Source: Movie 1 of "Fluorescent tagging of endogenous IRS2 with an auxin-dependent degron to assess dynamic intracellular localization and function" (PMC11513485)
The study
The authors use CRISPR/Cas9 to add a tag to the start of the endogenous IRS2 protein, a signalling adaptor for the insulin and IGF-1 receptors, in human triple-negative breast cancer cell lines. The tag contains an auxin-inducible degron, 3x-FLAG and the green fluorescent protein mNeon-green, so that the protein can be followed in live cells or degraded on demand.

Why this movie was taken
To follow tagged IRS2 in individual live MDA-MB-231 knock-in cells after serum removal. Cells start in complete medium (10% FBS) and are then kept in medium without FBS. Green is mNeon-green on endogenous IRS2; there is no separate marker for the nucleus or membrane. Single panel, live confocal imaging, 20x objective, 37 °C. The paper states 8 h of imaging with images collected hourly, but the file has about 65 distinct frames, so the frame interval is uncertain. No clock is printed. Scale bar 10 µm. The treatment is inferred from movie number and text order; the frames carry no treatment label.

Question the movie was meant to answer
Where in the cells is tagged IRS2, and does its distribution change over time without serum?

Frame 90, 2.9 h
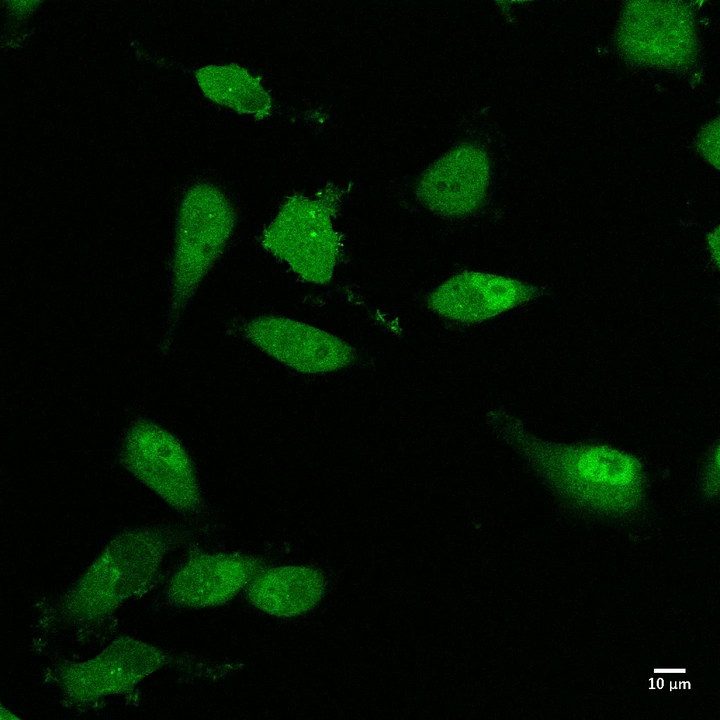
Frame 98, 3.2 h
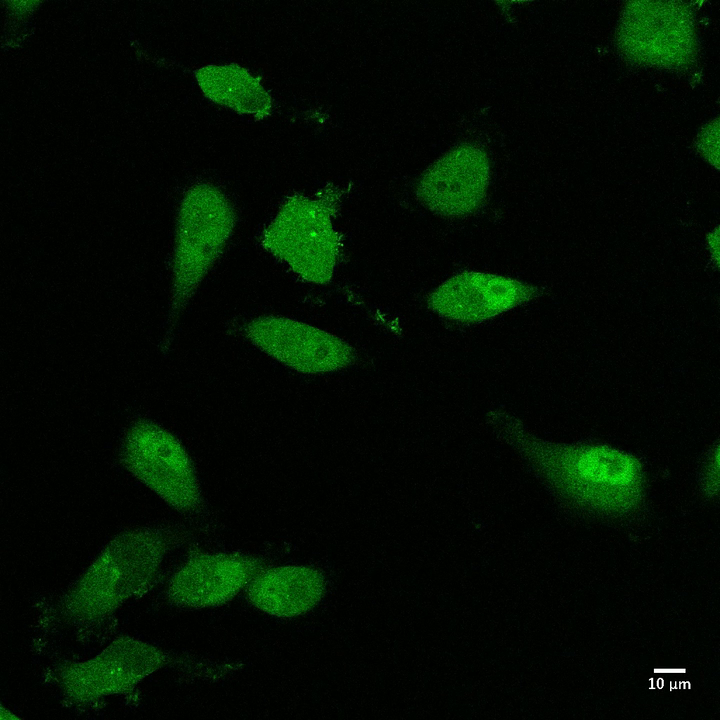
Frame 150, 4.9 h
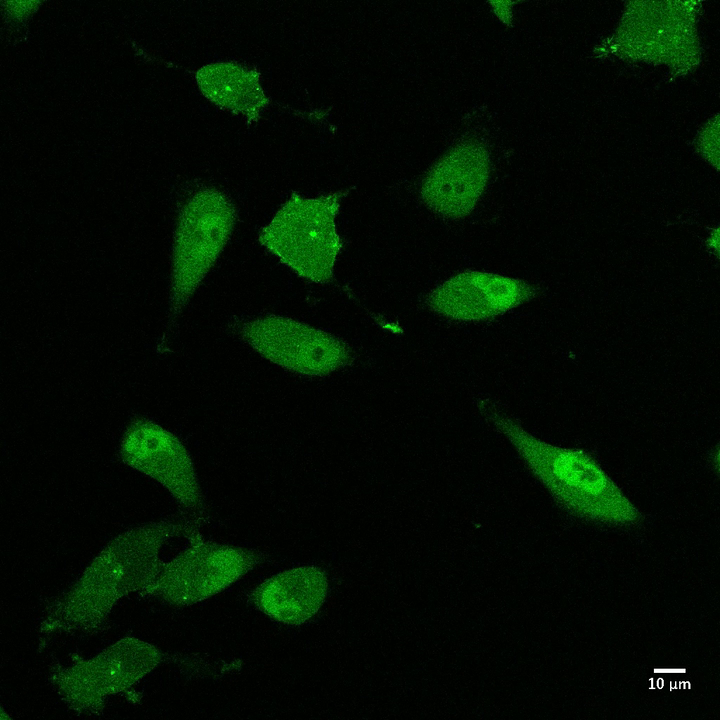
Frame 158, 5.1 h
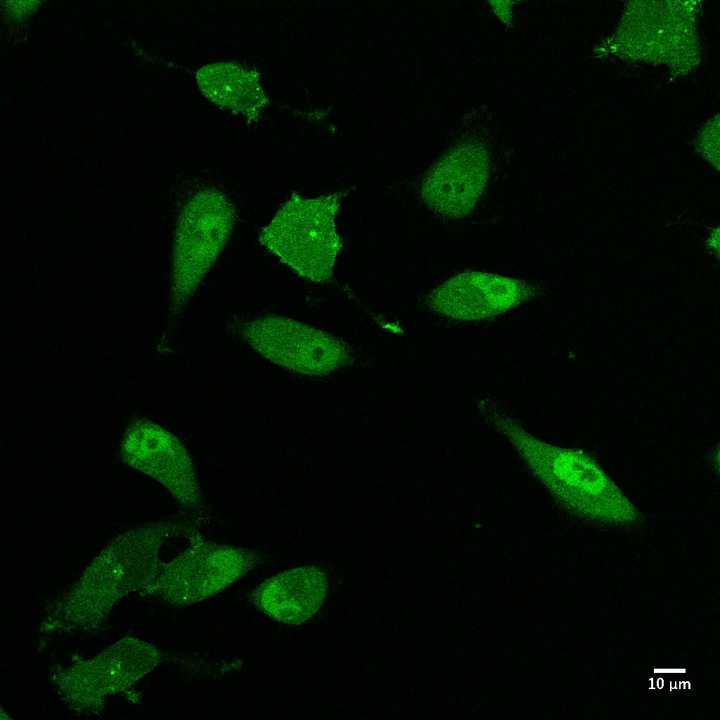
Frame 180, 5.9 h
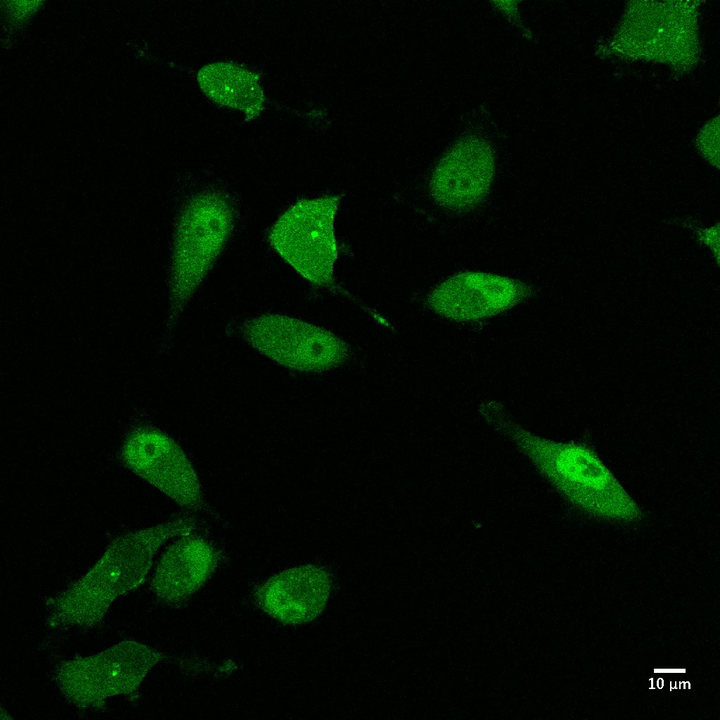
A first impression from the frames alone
Cells without nuclear IRS2 condense it into one or a few dominant, long-lived puncta, near the nucleus in the flat cells: centrosome, basal body or endosome?. Seen: scattered granules beside the dim nucleus give way to one dominant punctum per flat cell, and similar puncta recur from image to image in the triangular and contracted cells for hours. Their low number per cell is unusual for ordinary endosomes. Established: serum withdrawal promotes primary cilium assembly in many cell types, and insulin/IGF receptor signalling components have been found at ciliary bases in some cells. Inference: the spot could be IRS2 at a centrosome or basal body, though a clustered late endosome, aggresome or autofluorescent lysosome is also possible.

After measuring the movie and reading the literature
IRS2 shows one lasting spot in some cells
In 5 of 13 well-seen breast cancer cells, the tagged signalling protein IRS2 comes to show one dominant bright cytoplasmic spot for hours; about 4 of 22 cells do the same when serum is given back, so it is not a simple response to serum loss, and what the spot is remains unknown.

The tests that would name this spot cannot be run here: there is no co-stain, z-stack, untagged live cell or image after auxin. One test that could be run came out partly against the onset. Blurring the 5 h image lowers four of the five spots to about their early contrast, and fine detail does dip and recover through both long movies. So when the spots first form is uncertain.

What is seen is narrower. Movie 1 is nine hourly images. Five of 13 well-seen cells carry a cytoplasmic spot that stays within about 2-3 um for three to five hours. In two of the 13, the flat cells, several granules beside the dim nucleus give way to one main body holding about 0.9 of the granule signal. In the triangular and contracted cells the spot is brightest but shares the signal with companions, and in the triangular cell it weakens after 5 h. Equal-sized dark dips are almost absent, so noise is not the cause. Total granule signal in the flat cells rises as the diffuse pool dims, so the change is not only merging, and their bodies are clusters up to about 3.5 um. The link to cells without nuclear IRS2 is loose: a nuclear-bright neighbour has weaker puncta.

The useful comparison is Movie 2, where starved cells receive serum. About 4 of 22 cells show similar lasting spots, appearing at about 3-5 h. A spot seen whether serum is removed or restored is not explained by starvation-induced cilium assembly. Published work agrees: MDA-MB-231 showed no cilia after two drugs, and starvation is said not to raise cilia in such cells. A centrosome is unlikely but untested. Movie 3, with leptomycin B, gave no lasting spot in 17 segments, but it has only six images of mobile cells.

The best reading, at about even odds, is a central cluster of IRS2-containing granules: endolysosomes, an aggresome-like body or a condensate. Cause and compartment are untested. Untagged cells have roughly tenfold less green signal by flow cytometry (Fig. S1C), which does not exclude one fluorescent lysosome.

The source paper measures nuclear/cytoplasmic ratio and does not mention puncta. The nearest opened paper shows insulin-increased IRS1 condensates and asks whether IRS2 does the same. What is left as new is a lasting IRS2 spot in a minority of cells: a modest new case of a known kind. Auxin degradation with z-stacks, lysosome, p62 and pericentrin stains would settle it.

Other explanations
1. Focus change revealing pre-existing puncta: about 25%. For: fine detail dips and recovers in both long movies; blurring by 2.5 px brings 4 of 5 spots to 1.43-1.81. Against: the flat cells keep their nuclear outline throughout, and several granules give way to one, which blur does not produce; at 0 h fine detail is as high as at 6-8 h but no spot passes threshold, though the optical plane may differ.

2. Autofluorescent lysosome or tag remnant in lysosomes: about 15%. For: independent of serum direction, present in both long movies. Against: whole-cell green signal of untagged MDA-MB-231 is roughly tenfold lower by flow cytometry (Fig. S1C), but that says nothing about a single spot.

3. Centrosome about 8%, primary cilium about 2%. For: usually one central spot. Against: it also emerges after serum is added; several granules come first, up to about 3 um; MDA-MB-231 had no cilia 72 h after doxorubicin or taxol, and that paper states starvation does not raise TNBC cilia (PMC6652919).

4. Noise, compression, repeated frames: rejected (dips 0-1; positions recur in independent hourly images).

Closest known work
PMC9256590 (opened) is nearest: IRS1-GFP and endogenous IRS1 form cytosolic condensates, increased by insulin, not co-localising with lysosome or endosome markers; it leaves IRS2-4 as an open question. Same: IRS-family cytoplasmic foci. Different: IRS1, multiple foci, other cells, minutes after insulin. Left as new: a lasting, sometimes dominant spot of endogenously tagged IRS2 over hours in a minority of cells.

PMC4443775 (opened): review of IRS complexes and AP-1/AP-3 sorting; IRS-1 in vesicular structures and a mutant in late endosomes. Different: mostly IRS-1, no live single-cell course.

PMC6652919 (opened): no cilia in MDA-MB-231 after two drugs; used against the cilium reading.

PMC4076761 (search result only, a check, not opened): cilia loss in breast cancer.

PMC11513485 (source, opened): nuclear shuttling only.

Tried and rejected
A field-wide count of bright maxima was dominated by edges and nuclear texture. Wide-box peak tracking jumped to edges. Fixed boxes in a check lacked edge exclusion, so early values (for example contracted cell 3.50 at 2 h, triangular cell 2.91 at 0 h) are edge hits, and its correlations with focus and time (time: 0.86, 0.87, -0.31, 0.18, 0.88) are weak evidence either way. Checks gave no output and count as no test; the spindle control in a check was empty. The nucG control gave small spots up to 2.01 at 0 h and at most 1.78 later. Rejected: noise; serum withdrawal as the necessary trigger (Movie 2); strict absence from nuclear-bright cells. Not rejected: focus as a cause of the apparent onset. Searches for IRS2 puncta and IRS at centrosome or ciliary base found no direct match.

